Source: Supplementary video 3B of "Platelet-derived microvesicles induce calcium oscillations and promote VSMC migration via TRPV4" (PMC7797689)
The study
The authors collect microvesicles released by collagen I-activated rat platelets (PMVs), add them to cultured vascular smooth muscle cells (VSMCs) from rat thoracic aorta, and test what they do to calcium and cell migration.

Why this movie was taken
It is part of a set comparing possible calcium sources. The VSMC carries a FRET calcium biosensor (ECFP and YPet) introduced by adenovirus. The supplement lists this cell as pre-incubated with 2-APB, an antagonist of the IP3 receptors that release calcium from internal stores (0.1 mM, 20 min before PMVs); companion movies use calcium-free medium or DMSO solvent. Colour is the FRET/ECFP ratio: hot colours mean high ratio (high cytoplasmic calcium), cold colours low. Single panel, black background. The movie covers before and after PMV addition; the frame of addition is not given. Images were acquired every 30 s, but the file has repeated frames and no printed clock. No scale bar is visible in the frames shown.

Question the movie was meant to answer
With 2-APB present, what does the cytoplasmic calcium signal do over time when PMVs are added?

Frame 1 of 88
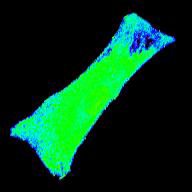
This vascular smooth muscle cell is spread and elongated, with a broad body and flared, cornered ends that are probably adhesive, the shape of a cultured, migration-capable cell rather than a packed contractile one. In smooth muscle generally, pumps keep resting cytoplasmic calcium near 100 nM by exporting it or loading it into the sarcoplasmic reticulum. It rises when receptors coupled to phospholipase C generate IP3 and open IP3 receptors on that store, or when plasma membrane channels admit calcium; calmodulin then drives myosin contraction and adhesion turnover. The experiment asks whether platelet microvesicles can still raise calcium with the IP3 route blocked. At 0.1 mM, 2-APB also inhibits store-operated entry and some TRP channels, so a lost response would not implicate the store alone.

The cell appears to be at rest, presumably before the vesicles arrive: the FRET/ECFP ratio is intermediate and fairly even through the body, with no hot focus or wave front. The ratio falls toward both ends and is lowest in a patch within one flared end. That could be locally lower calcium, but its speckle suggests thin cytoplasm with too little sensor for a reliable ratio, so the cell body is the safer baseline.

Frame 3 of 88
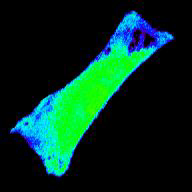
The cell keeps its cytoplasmic calcium near baseline: the FRET/ECFP ratio through the thick body is about where it started, so there is no sustained rise to credit to the microvesicles, if they have been added yet. The ratio rose briefly across most of the cell and was back within one frame. One long edge read high while the opposite edge read low, which points to a shift between the two channels or in focus. A small, fast calcium transient can't be excluded at 30 s sampling.

Both flared ends now read lower, and the patch in one end has opened into gaps separated by strands. Pumps clearing calcium only at the ends is possible, but calcium diffuses through cytoplasm, and the lowest readings again lie where the lamella is probably thinnest. Sparse sensor still explains this better than a local calcium fall.

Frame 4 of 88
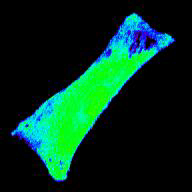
The cell still holds its cytoplasmic calcium at baseline: the FRET/ECFP ratio through the thick body is essentially unchanged, with no hot focus and no wave travelling along the cell. Calcium leak and influx therefore appear to be balanced by pumping. Because the moment of PMV addition is unknown, this steady level cannot yet be read as 2-APB blocking a response.

The ratio at the corners of the flared ends is slightly higher, but no more than the earlier flicker. The gaps in one end have partly refilled with low-ratio strands, so the opening noted before was probably sensor signal crossing the detection limit in thin lamella, not cytoplasm tearing or retracting. That again favours sparse sensor over a local calcium fall. Both ends have moved together by a similar small amount, which fits drift of the field better than crawling, where one end would advance or the other retract.

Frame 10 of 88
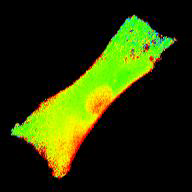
The cell is still at its resting calcium level through frame 9: the FRET/ECFP ratio in the thick body stays where it was at frame 4, apart from a weak rise around frame 7 that reverses at once, like the one at frame 2. Leak, entry and pumping therefore remain balanced, and there is no response to explain yet.

Frame 10 does show a higher ratio, strongest along one margin of the broader end and in an oval that is probably the nucleus, but it should not be read as the start of a response. The cell has a different outline there. One flank beside the narrower end bulges outward by about 4% of the cell's length and meets the tip at a notch, although neither feature is present at frame 9. A cell is unlikely to remodel a margin that far within one sampling step. The identical image is also filed much later in the movie, so it is almost certainly a late frame out of sequence, and the real onset has to be judged from frame 9 forward.

The oval already read slightly high at baseline, so part of its contrast with the cytoplasm may be a fixed sensor offset.

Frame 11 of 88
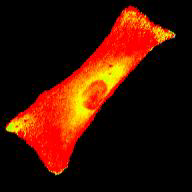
The cell goes from rest to a very high calcium signal in a single step: compared with frame 9, the last image that belongs before it, the FRET/ECFP ratio has risen through the whole cell, including the thick body, and nearly half the cell area is at the top of the scale. This is the first real response. If it is calcium, 2-APB did not abolish it, through either incomplete IP3 receptor block or another entry route.

The whole cell has also jumped sideways by about 3% of its length, far more than in the preceding frames, with little change in shape. That fits a pause in imaging while fluid is added, so this is probably the moment of PMV addition. It also means that flow or refocusing could contribute to the rise.

Cytoplasm around the nucleus reads lowest. Influx across the membrane would load thin regions fastest, and crowded mitochondria and SR may take calcium up there. However, the enclosed nucleus reads higher than its surroundings, so organelle autofluorescence or a channel offset could also produce this pattern. The clipped scale hides the true peak.

The cell does not shorten, so contraction is not evident. The speckled patch in the narrower end has filled in, as expected if weak sensor signal there has crossed the detection limit.

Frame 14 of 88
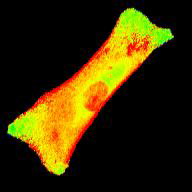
The cell completes its whole-cell calcium peak and starts to recover. The FRET/ECFP ratio saturates almost everywhere at frame 12, nucleus included, then drops steeply within one frame. At frame 14 the narrower half falls further while the broader half holds or rises slightly, so the decay pauses well above rest. Decay begins when removal exceeds supply: probably SERCA refilling the SR and PMCA or Na⁺/Ca²⁺ exchange exporting calcium, as release or entry wanes. The uneven pause suggests that supply continues longest in the broader half. 2-APB may have limited the duration, but only the companion movies can test that.

The ends fall first and furthest, which fits fast export from thin cytoplasm, yet the margins stay near maximum, so they more likely reflect background or channel mismatch. The shrinking, speckled hot patch behind one end could be slower clearance or weak sensor signal.

The perinuclear zone stayed relatively low at the peak and the ends never led, weakening my earlier suggestion that influx loaded thin regions first. The cell does not clearly shorten, so contraction remains undetected.

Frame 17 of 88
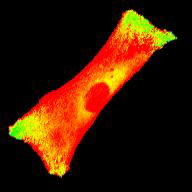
The cell clears its first calcium rise and then fires again: the FRET/ECFP ratio falls to about its resting level throughout the body, stays there for one more frame, then climbs in a single step to saturation in the nucleus and much of the cytoplasm. The single transient I described now looks like the start of repetitive spiking. A second rise after full recovery is also hard to blame on one disturbance at addition.

Repetition implies that the source recovers between spikes. That could be residual IP3 receptor release, ryanodine receptor release, or bursts of voltage-gated entry, the last two not being direct IP3 receptor targets. Without the addition time, spontaneous activity is also possible.

Both rises leave the perinuclear cytoplasm and the ends lowest. The hot patch behind one end stays speckled even at rest, favouring unreliable sensor signal over slow clearance. The cell drifts without clear shortening.

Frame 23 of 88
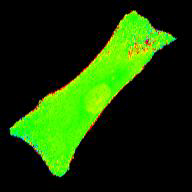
The cell keeps spiking, and one of the spikes looks like a travelling calcium wave. After the frame 17 spike clears within one frame, the FRET/ECFP ratio rises only in the broader flared end, with a boundary crossing the nucleus while the opposite half stays low. One frame later that end is back to rest and the opposite half is mildly raised, as if the wave had crossed and was fading there. A whole-cell spike follows at frame 22, somewhat weaker than at frame 17, and is gone by frame 23.

A moving front suggests regenerative release, in which calcium from one SR site triggers its neighbours through ryanodine receptors or IP3 receptors that 2-APB failed to block. Two separate local events remain possible at this sampling rate. Voltage-gated entry, which I suggested earlier, now looks less likely as the sole source because it should raise calcium almost simultaneously along the cell.

Each spike clears within about a frame, faster than the first rise, so calcium removal remains strong; brief spikes may be missed.

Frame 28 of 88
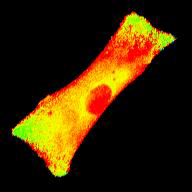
The cell launches another calcium event from its broader flared end, then spikes along its whole length. At frame 24 the FRET/ECFP ratio is high in that end and falls off across the nucleus, while the far half stays near rest. A gradient within the nucleus is hard to explain by a fixed sensor offset, so it supports real calcium. One frame later the far half is only mildly raised, so the wave probably weakened as it crossed.

The repeated start suggests that this end holds an excitable release site, perhaps a dense cluster of SR channels or a spot of calcium entry. Some waves may fade where SR stores have not refilled or where 2-APB lowers IP3 receptor excitability; the companion movies would have to test this.

Recovery is incomplete here: the body and especially the nucleus stay slightly raised through frame 27, so my statement that each spike clears within about a frame was too general. At frame 28 the narrower end matches or exceeds the broader one, which could be a late wave phase or separate release. The cell shows no clear shortening.

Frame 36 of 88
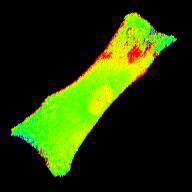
The cell keeps firing strongly, and its calcium events now seem to come from two places. The frame 28 spike clears almost fully by frame 29, and at frame 30 the FRET/ECFP ratio rises through the whole cell again, about as strongly as at frame 28, with the narrower half and nucleus highest. It falls at frame 31, then at frame 32 a third strong spike is led by the other half: a strip along one margin of the broader end near the nucleus saturates. Three large spikes spaced two frames apart, about a minute, mean that the source recovers quickly despite 2-APB.

The next events are smaller and follow the same alternation: a modest rise in the narrower half at frame 34, then one in the strip and nucleus at frame 35. Two excitable regions, each with its own SR release or entry site, would explain this. A single wave caught at different phases could also do so, because spikes this frequent are barely resolved at 30 s sampling. The strip is wider than the unreliable bright rim and rises and falls with the events.

By frame 36 the broader end is near rest, while the narrower half stays raised, suggesting slower clearance or a fading event there. The cell does not clearly shorten, but the flank beside the narrower end has been creeping outward and now bulges slightly, as a slowly spreading lamella would.

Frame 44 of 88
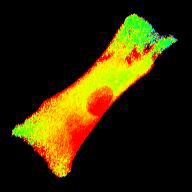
The cell keeps up frequent calcium spiking, again alternating between its two halves before one larger event recruits both. At frame 37 the FRET/ECFP ratio rises through the body, most in the nucleus and narrower half. It dips at frame 38, and at frame 39 the margin strip in the broader end and the nucleus surge while the narrower half rises slightly. After two intermediate frames, frame 42 brings one of the strongest spikes since frame 17, with the strip, nucleus and much of the narrower half near saturation together. That fits two excitable regions firing nearly in step, or one wave crossing the whole cell between samples.

The spike drops within one frame, then the strip surges once more at frame 44. The nuclear side facing it is saturated while the narrower end stays lower, consistent with calcium spreading from this site. Its repeated firing suggests that the local store refills, or entry recurs there, despite 2-APB.

Between spikes the body no longer returns to rest: at frame 43 it sits clearly above its level at frame 16. Removal may not keep up with spikes a minute or two apart, although slow sensor or background drift would look similar. The nucleus follows the neighbouring cytoplasm up and down without a measurable lag, as expected if calcium passes freely through nuclear pores. The flank beside the narrower end bulges further, and there is no clear shortening.

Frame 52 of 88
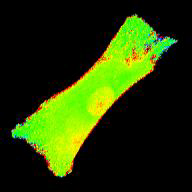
The cell's calcium spikes shrink but do not stop. By frame 45 the broader end is near its between-spike level while the narrower half and nucleus remain raised, an order that fits calcium spreading from the margin strip toward the narrower end. At frame 46 the FRET/ECFP ratio rises again in the strip, nucleus and narrower half, to a clearly lower peak than at frames 42 and 44. A third event follows: the strip peaks at frame 49 and the nucleus one frame later, while the narrower half barely changes. Release at the strip is therefore still recurring, but it recruits less of the cell each time.

Fading stimulation, partly refilled stores, receptor desensitisation or 2-APB could each lower the calcium available for a full wave. By frame 52 most of the body has fallen to its lowest level since about frame 31, but the strip stays mildly raised, which suggests local leak or entry between spikes.

The speckled patch grows and shrinks with the narrower half, so it probably carries some calcium signal on top of an offset. Beside it, the flank now stands out as a shoulder, separated from the tip by a notch. This outline has built up gradually through the spiking, so it is more likely local spreading of the lamella than contraction.

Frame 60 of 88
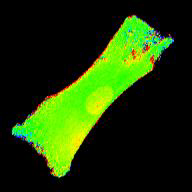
The cell is winding down but not silent. The body's FRET/ECFP ratio is low at frame 53, then the margin strip in the broader end rises again at frame 54 and the nucleus rises with it, while the narrower half changes little. Both fall back over the next two frames. This looks like one more small event at the familiar site, now too weak to recruit the whole cell. Frames 57–60 repeat the images of frames 53–56, so the second, identical rise at frame 58 is not a new event, and the stretch covers about two minutes of recording rather than four.

Fading stimulation, receptor desensitisation, underfilled SR or 2-APB could each explain the weakening; the ratio alone cannot separate them. The strip stays mildly raised even between events, which fits a small local leak or entry, but a constant plateau could also include a sensor offset, so my leak reading at frame 52 is less secure than it sounded. The nucleus also stays slightly above the cytoplasm, as at baseline.

By the end of the stretch the body is lower than at frame 43 but still above its level before the first rise, so either calcium has not fully recovered or the ratio has drifted. The shoulder beside the narrower end persists, and the cell does not clearly shorten.

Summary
This vascular smooth muscle cell answered with a large calcium rise and then repeated spikes despite the listed 2-APB treatment, and the spikes faded toward the end. Smooth muscle calcium rises by SR release or membrane entry and falls as pumps refill the SR or export it; the movie cannot identify these routes directly.

The file is not in simple time order. Frame 10 is identical to frame 61 and belongs late, frames 57–60 repeat 53–56, and frames 62–88 repeat 18–44. Only 56 images are distinct, about 27.5 min at 30 s if there were no pauses, and the spiking after frame 61 is a replay.

The FRET/ECFP ratio was steady through frame 9, apart from small flickers. It rose in one step to near saturation at frames 11–12, returned near rest by frames 15–16, and spiked again at frame 17. Spikes or local events then came every two to four frames (1–2 min), with strong ones at 22, 28, 30, 32, 42 and 44. They shrank at 46 and 49–50, and only small events at one margin remained at 54 and 61. The level between spikes climbed until about frame 43 and then fell, still above the start; drift may contribute. The cell did not clearly shorten.

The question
The movie answers this partly. With 2-APB listed as present, the cytoplasmic signal goes from a low baseline to a large single-step rise, then repeated spikes, then decline. Calcium signalling was therefore not abolished. In a related smooth muscle line, 0.1 mM 2-APB also reduced but did not abolish vasopressin-driven oscillations (PMC7695684).

The rise at frame 11 coincides with an abrupt shift of the cell, and companion recordings also step at frames 11–12 with a shift, so this is probably the addition. That does not prove PMVs were the cause: the companion listed as medium only (2B) also jumps sharply, so either the listing is swapped or adding fluid can itself raise the ratio. The DMSO companion steps up and mostly stays high without such spikes, and the calcium-free one rises only slightly. These are single cells, perhaps on different scales, so they cannot show how much 2-APB changed the response or which source remained. Block was not verified and the scale saturates.

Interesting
1. Events often alternated between a strip along one margin of the broader end (32, 39, 44, 49, 54) and the narrower half (30, 34, 37). There may be two excitable SR or entry sites, or one wave sampled at different phases. I am moderately confident that the strip recurs, less so that there are two sites. Faster imaging, a membrane-targeted sensor, and ryanodine receptor or entry blockers would test this.

2. The nucleus read above nearby cytoplasm almost throughout, but it rose and fell with it, with no measurable lag at this sampling. Free passage through pores fits, as shown in neurons (PMC1950097), so the difference is probably mostly sensor or autofluorescence offset. In-cell calibration and a calcium-insensitive FRET control would help.

3. Strong spikes caused no clear shortening, yet the flank beside the narrower end, on the same long edge as the strip, moved outward by about 4% of cell length between frames 11 and 56 while the opposite edge held still. This may be lamella spreading, relevant to migration, but one cell cannot link it to the spikes. Brighter membrane labelling, traction microscopy and blocking the spikes would separate spreading, force and calcium.

